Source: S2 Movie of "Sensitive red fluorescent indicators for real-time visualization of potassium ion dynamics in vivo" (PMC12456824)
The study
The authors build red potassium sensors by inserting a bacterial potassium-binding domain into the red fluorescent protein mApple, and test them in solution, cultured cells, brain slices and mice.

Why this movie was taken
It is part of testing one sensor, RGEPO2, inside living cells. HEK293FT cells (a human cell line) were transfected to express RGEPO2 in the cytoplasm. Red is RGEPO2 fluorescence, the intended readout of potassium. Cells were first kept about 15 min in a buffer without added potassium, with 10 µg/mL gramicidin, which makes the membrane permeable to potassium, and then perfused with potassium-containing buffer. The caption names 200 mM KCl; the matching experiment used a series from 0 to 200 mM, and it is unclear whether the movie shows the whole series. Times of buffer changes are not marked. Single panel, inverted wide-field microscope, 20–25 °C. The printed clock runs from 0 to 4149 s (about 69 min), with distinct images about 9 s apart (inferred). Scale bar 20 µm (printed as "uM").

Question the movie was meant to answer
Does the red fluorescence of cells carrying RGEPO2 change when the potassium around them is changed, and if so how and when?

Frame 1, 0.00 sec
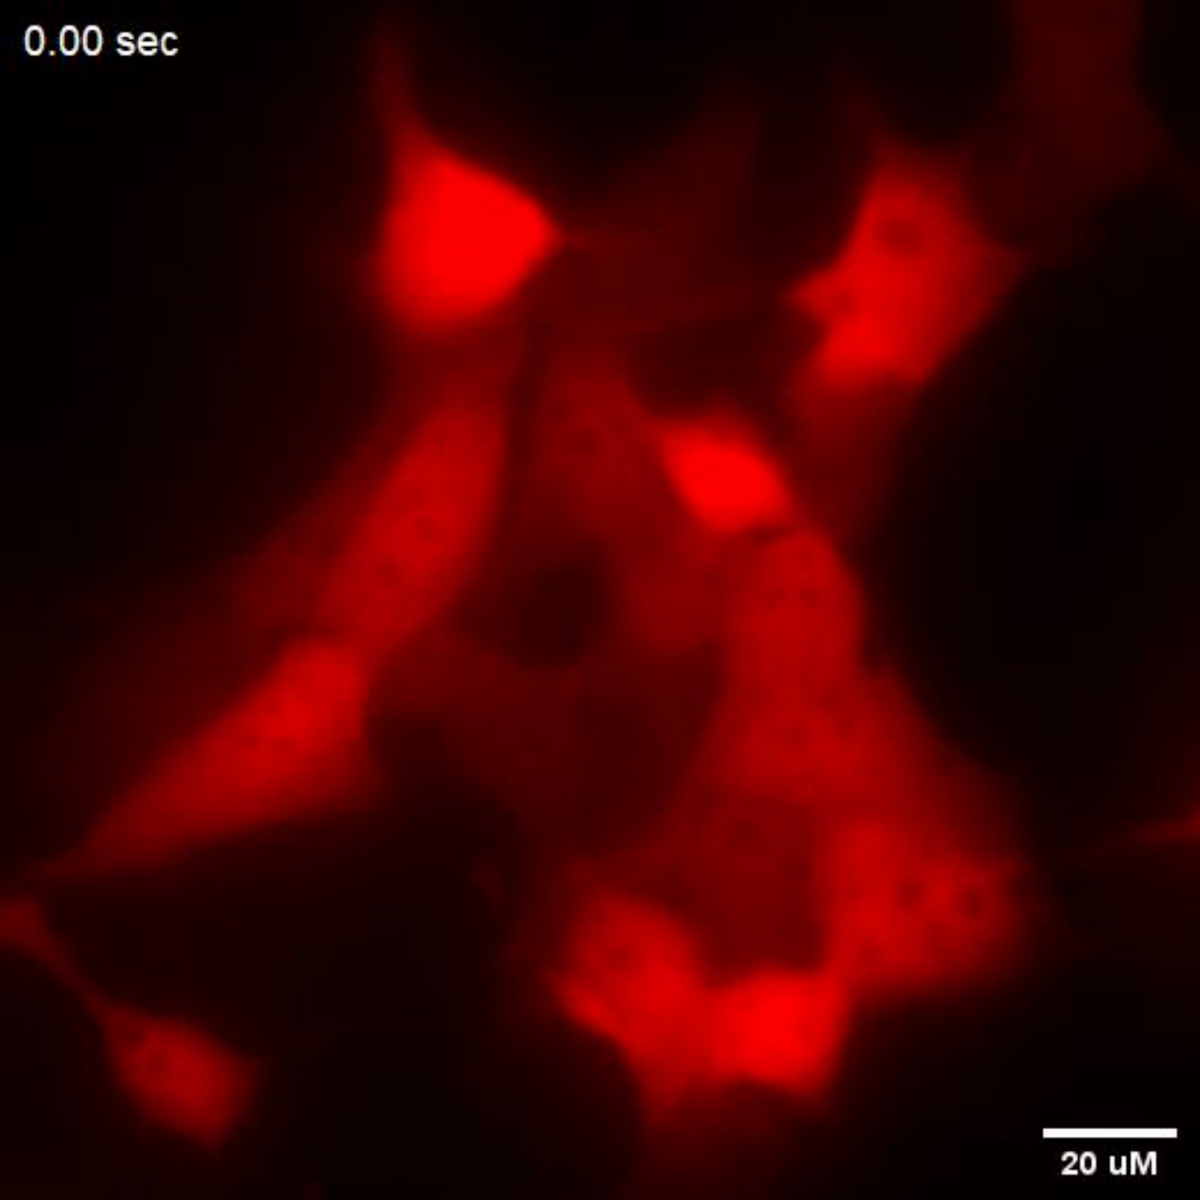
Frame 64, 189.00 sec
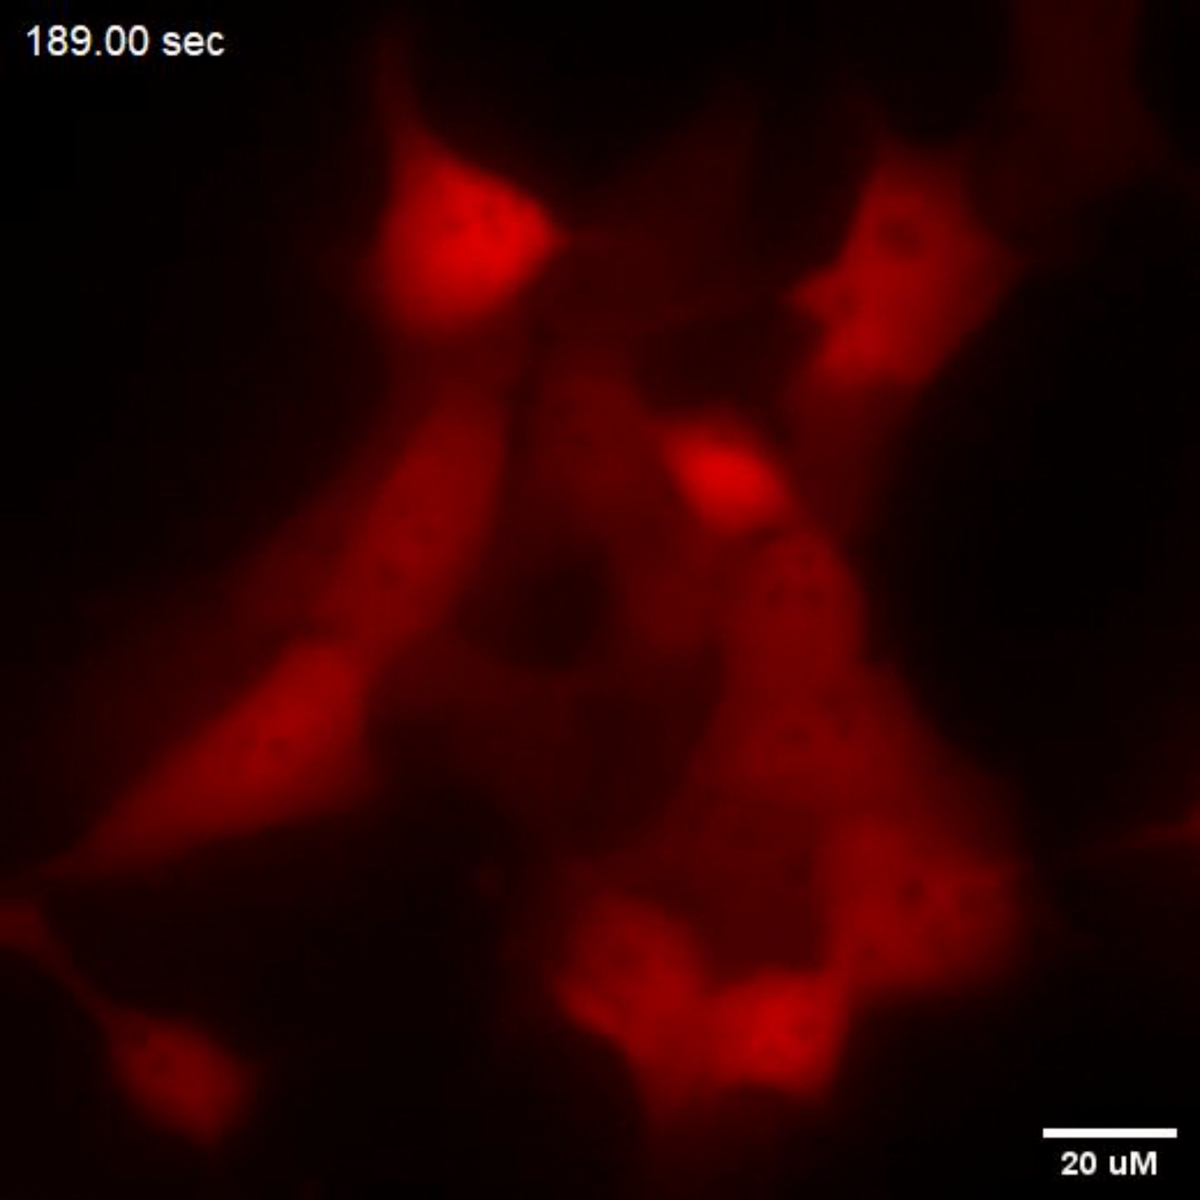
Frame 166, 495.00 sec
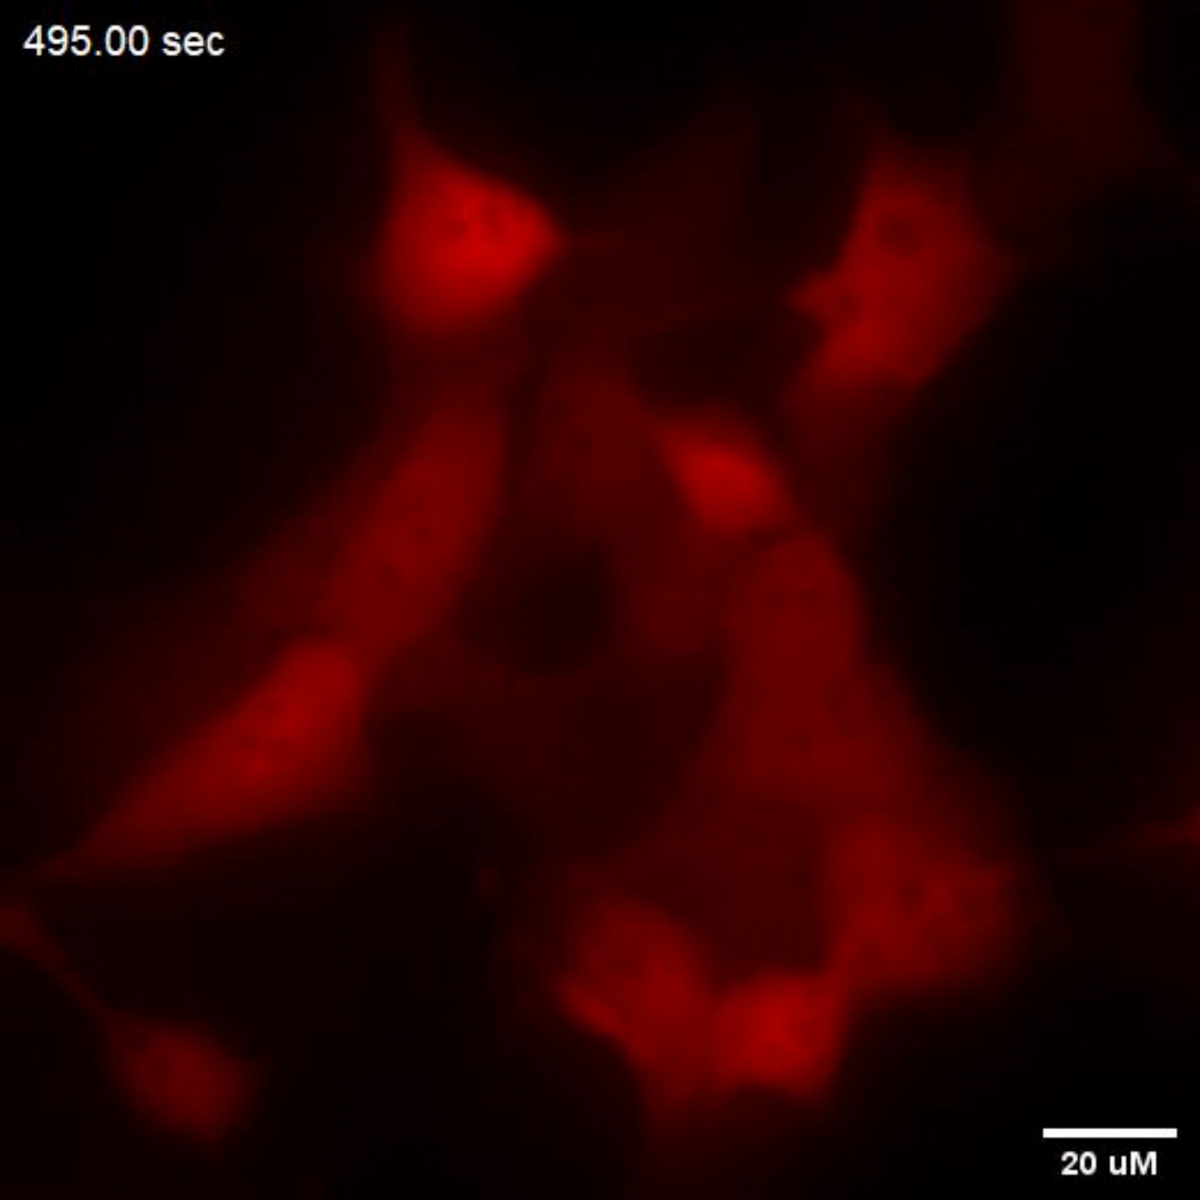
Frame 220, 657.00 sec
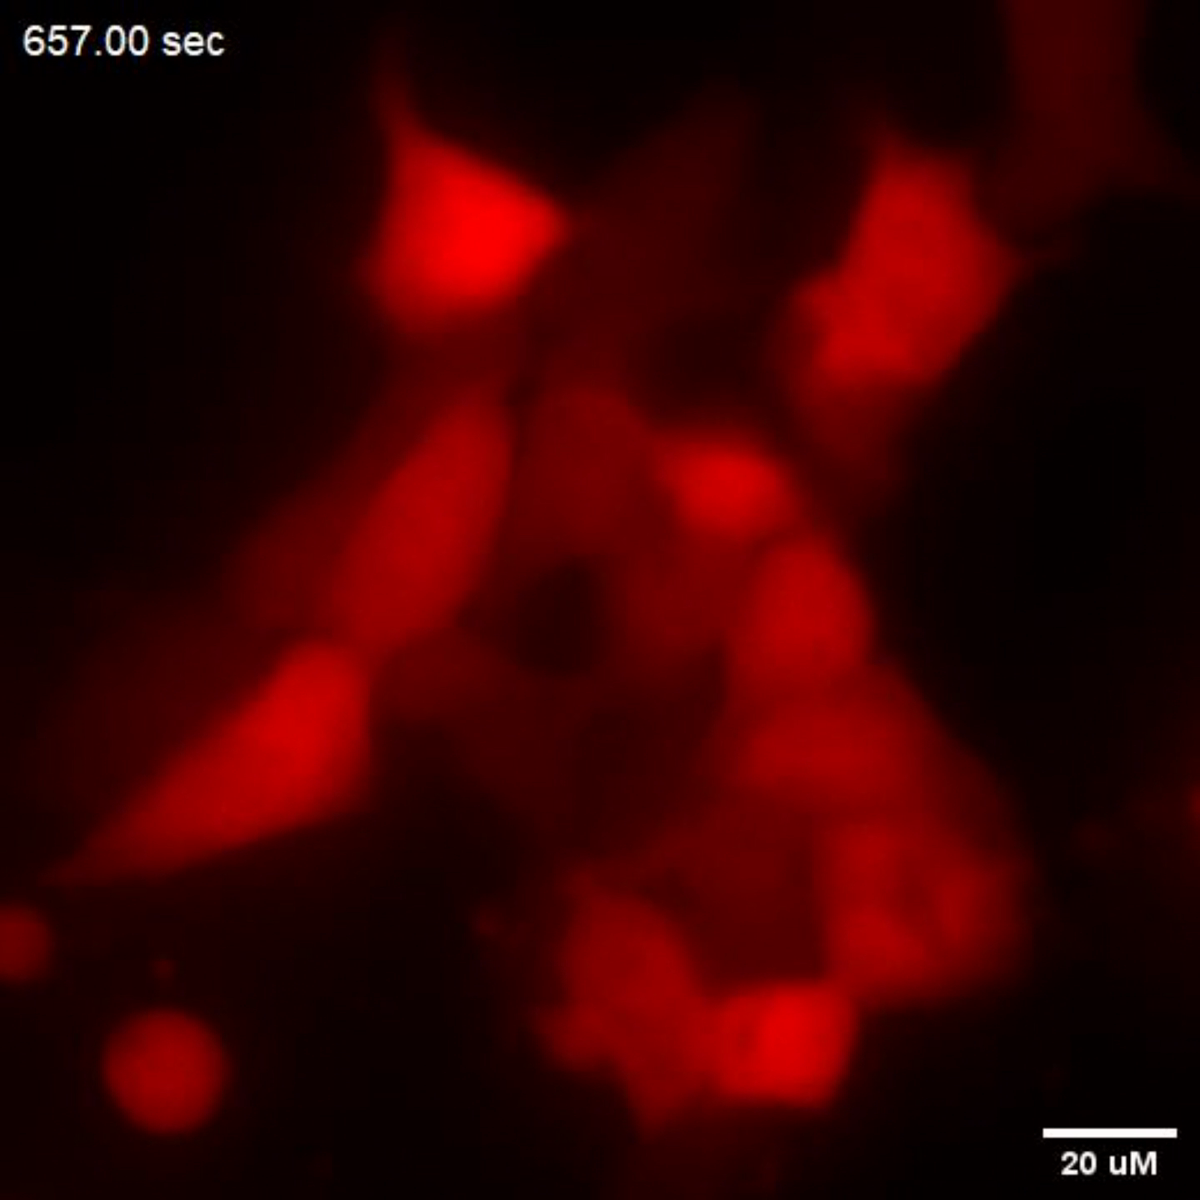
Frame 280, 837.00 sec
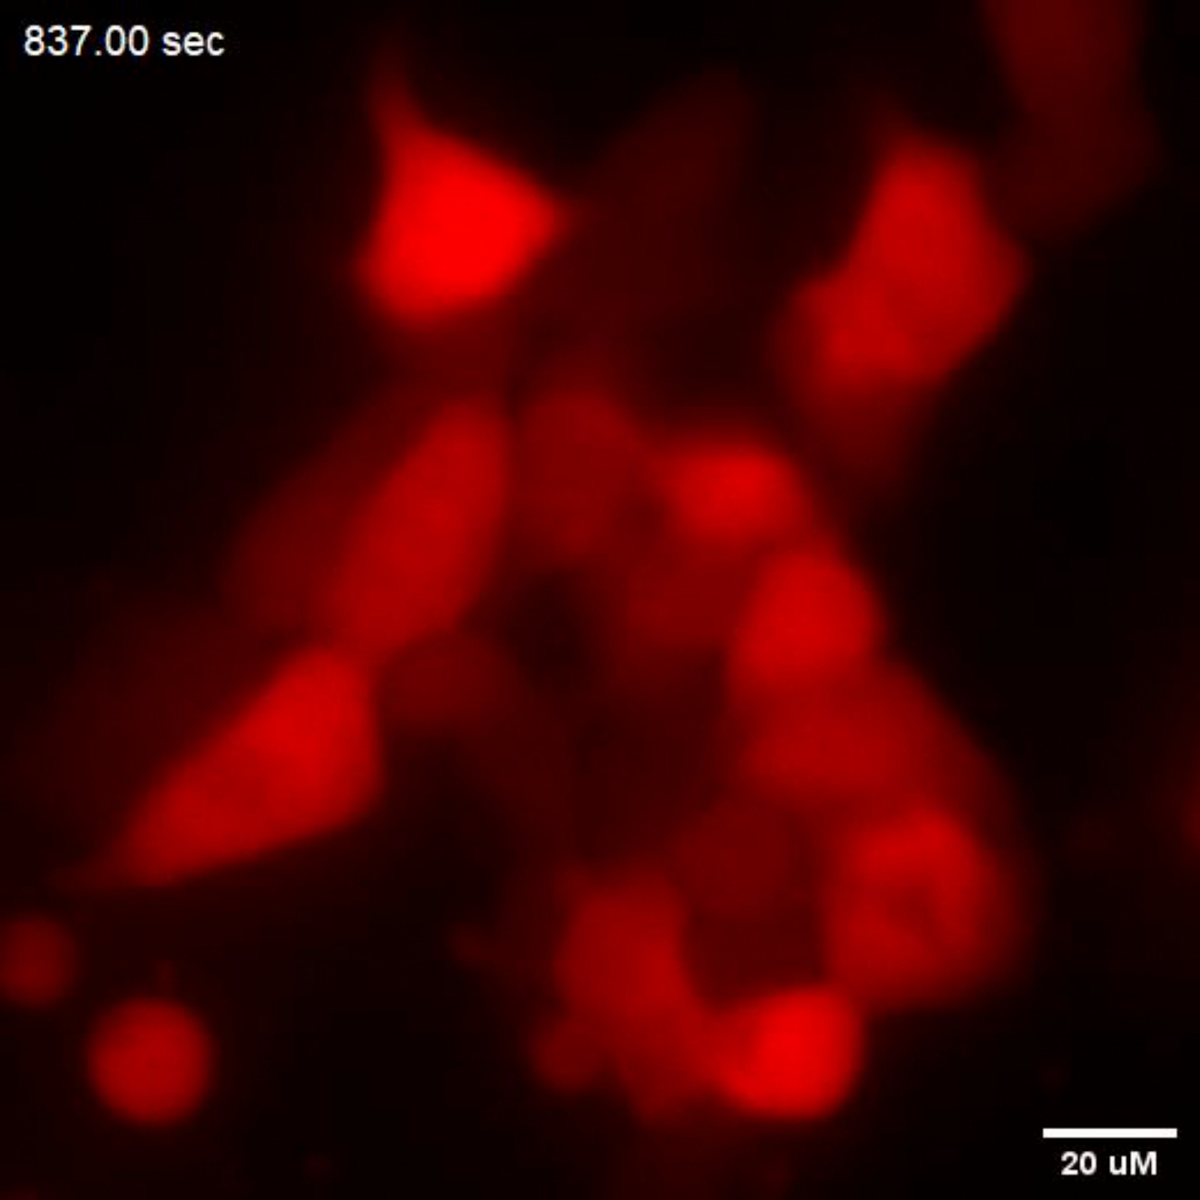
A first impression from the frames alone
Washout does not return RGEPO2 to baseline, and the offset differs between cells. Seen: after the shared fall from about 3006 s the signal levels off from about 3500 s. The column and spindle-shaped cell stay clearly brighter than at 0, 495 and 972 s, while the bright pair ends only near its starting brightness. Bleaching could only lower the endpoint, so the offset is real in those cells. Inference: possible causes are potassium trapped because gramicidin exchange is incomplete, sensor concentrated in permanently smaller or compacted cells, a lasting pH difference, or slowly reversible sensor activation. A bath that simply was not potassium-free would shift all cells, which makes the between-cell difference the more informative part.

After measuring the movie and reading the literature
Potassium sensor stays brighter after potassium washout
Nineteen minutes after potassium is washed away, all 13 measured places in the cells are still about 1.5 to 2.4 times as bright as at their dimmest point before potassium was added, including the pair of cells thought to have recovered, and the paper's own graphs already show this incomplete return.

The causes proposed for this finding cannot be tested here: no pH reporter, cell volume, buffer log or reference protein was recorded. A lasting offset is also not shown. Signal was still falling over the last ten minutes in 11 of 12 boxes, and a slow return all the way to baseline fits as well as a raised endpoint in 7 of 12.

What is seen is simple. For the first 495 s every cell dims by about 40%, which looks like potassium still leaving through gramicidin (inference). The signal then climbs in five steps and drops after about 3010 s. At 4131 s, 13 of 13 discs moved with the cells are brighter than at 495 s. The six unclipped discs average 1.91 times, SD 0.34, range 1.47–2.41; seven others touch the clip.

The first reader's contrast is weaker than described. The pair looks recovered because it ends near its t=0 level, but t=0 is not baseline: against 495 s it stands at 1.47 and 1.79. Six of 13 discs end within about 8% of t=0, so the choice of baseline decides much of the story. Its upper cell is the lowest unclipped disc, but there is only one such pair. Crowded and isolated discs differ as 2.16 to 1.86, p = 0.09 with five each. The column contracts and overlaps, and subtracting haze lowers it to 2.31 and 1.86.

Bleaching has the wrong sign. Shrinkage alone is unlikely in three isolated regions, where area is 0.97–1.19 of its earlier value and integrated light 1.6–2.0, though two other boxes did shrink. Slow potassium loss, leftover bath potassium, and alkaline drift of a bicarbonate buffer acting on a pH-sensitive sensor remain open. Valinomycin/CCCP traces that return near zero argue against a sticky sensor and also weaken the pH idea.

The paper already plots the residual. Fig 2J shows this field, and 3 of 3 gramicidin cultures end above zero: about 35, 105 and 55% in Fig 2K, S9C and S9D. The text says that fluorescence returned to baseline and reversibility is full, just after citing valinomycin data. What remains is a mismatch between a sentence and figures, and a baseline taken after a depletion that the plots omit. Two astrocyte movies without gramicidin end 28–49% above their early minimum, still falling, but are a different experiment. Passages read in earlier sensor papers and the Primer describe no such residual. Longer washout with unclipped data, a pH sensor and potassium-insensitive mApple would decide.

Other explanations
Display clipping or black level: alters sizes, cannot create the offset; the paper's background-subtracted traces have it. About 3%.
Bleaching: wrong sign; excluded.
Compaction as sole cause: in three isolated regions area end/495 is 1.19, 1.00, 0.97 while integrated light is 1.61, 1.72, 2.03 (first and third partly clipped). About 10%. Against my rejection: only three regions, and fixed-box areas in the dim top-middle (0.59) and lower column (0.80) do shrink.
Residual bath potassium: raises all cells, as seen; unequal ratios can come from haze and geometry. About 15%.
Poor gramicidin exchange in particular cells: initial depletion is similar across boxes (tau 140–194 s), but the washout fits range from 70 to 537 s, with clipped early samples and poor fits, so this is not excluded. About 15%.
Slowly reversible sensor: valinomycin/CCCP traces come back near zero. Blue-light activation reverses in tens of seconds; green-light effects over an hour were not tested. About 5%.
Against alkaline drift: CCCP also equilibrates protons and those traces come back near zero, although from a baseline said to hold more potassium.

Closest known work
Nearest: PMC12456824 (the source, opened): same sensor, manipulation and field; residual plotted in 3 of 3 cultures. Left as new: only the per-cell numbers and the visible pre-titration depletion, plus the text–figure mismatch.
PMC5681659 (GEPII, passages opened): gramicidin/digitonin depletion and reloading; ratio sensor; no residual described in passages read.
PMC9481166 (GINKO2, passages opened): strong pH dependence and warning; digitonin titration; no washout residual in passages read.
PMC6331434 (passages opened): valinomycin calibration of GINKO1.
PMC11178854 (passages opened): nothing on gramicidin washout found.
PMC8553451 (passages opened): gramicidin has effects beyond conductance; no potassium imaging.
PMC12551949 (Primer, passages opened): summarises the sensors; no washout residual in passages read.

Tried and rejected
Withdrawn from my first version: that the fall settles at a new level (a check fits a slow return equally well in 7 of 12 boxes), and that washout is as fast as depletion (I had quoted only the better fits; the full range is 70–537 s). Box means were replaced by moved discs because cells cross borders. t=0 was rejected as baseline. Bleaching was rejected; compaction as sole cause only weakly rejected. Crowded-versus-isolated difference tested, p = 0.09, not claimed. Matching the movie to one plotted culture was left open. Absolute potassium was not calculated. Box traces for dimTR and column middle and upper were not extrapolated because of motion.

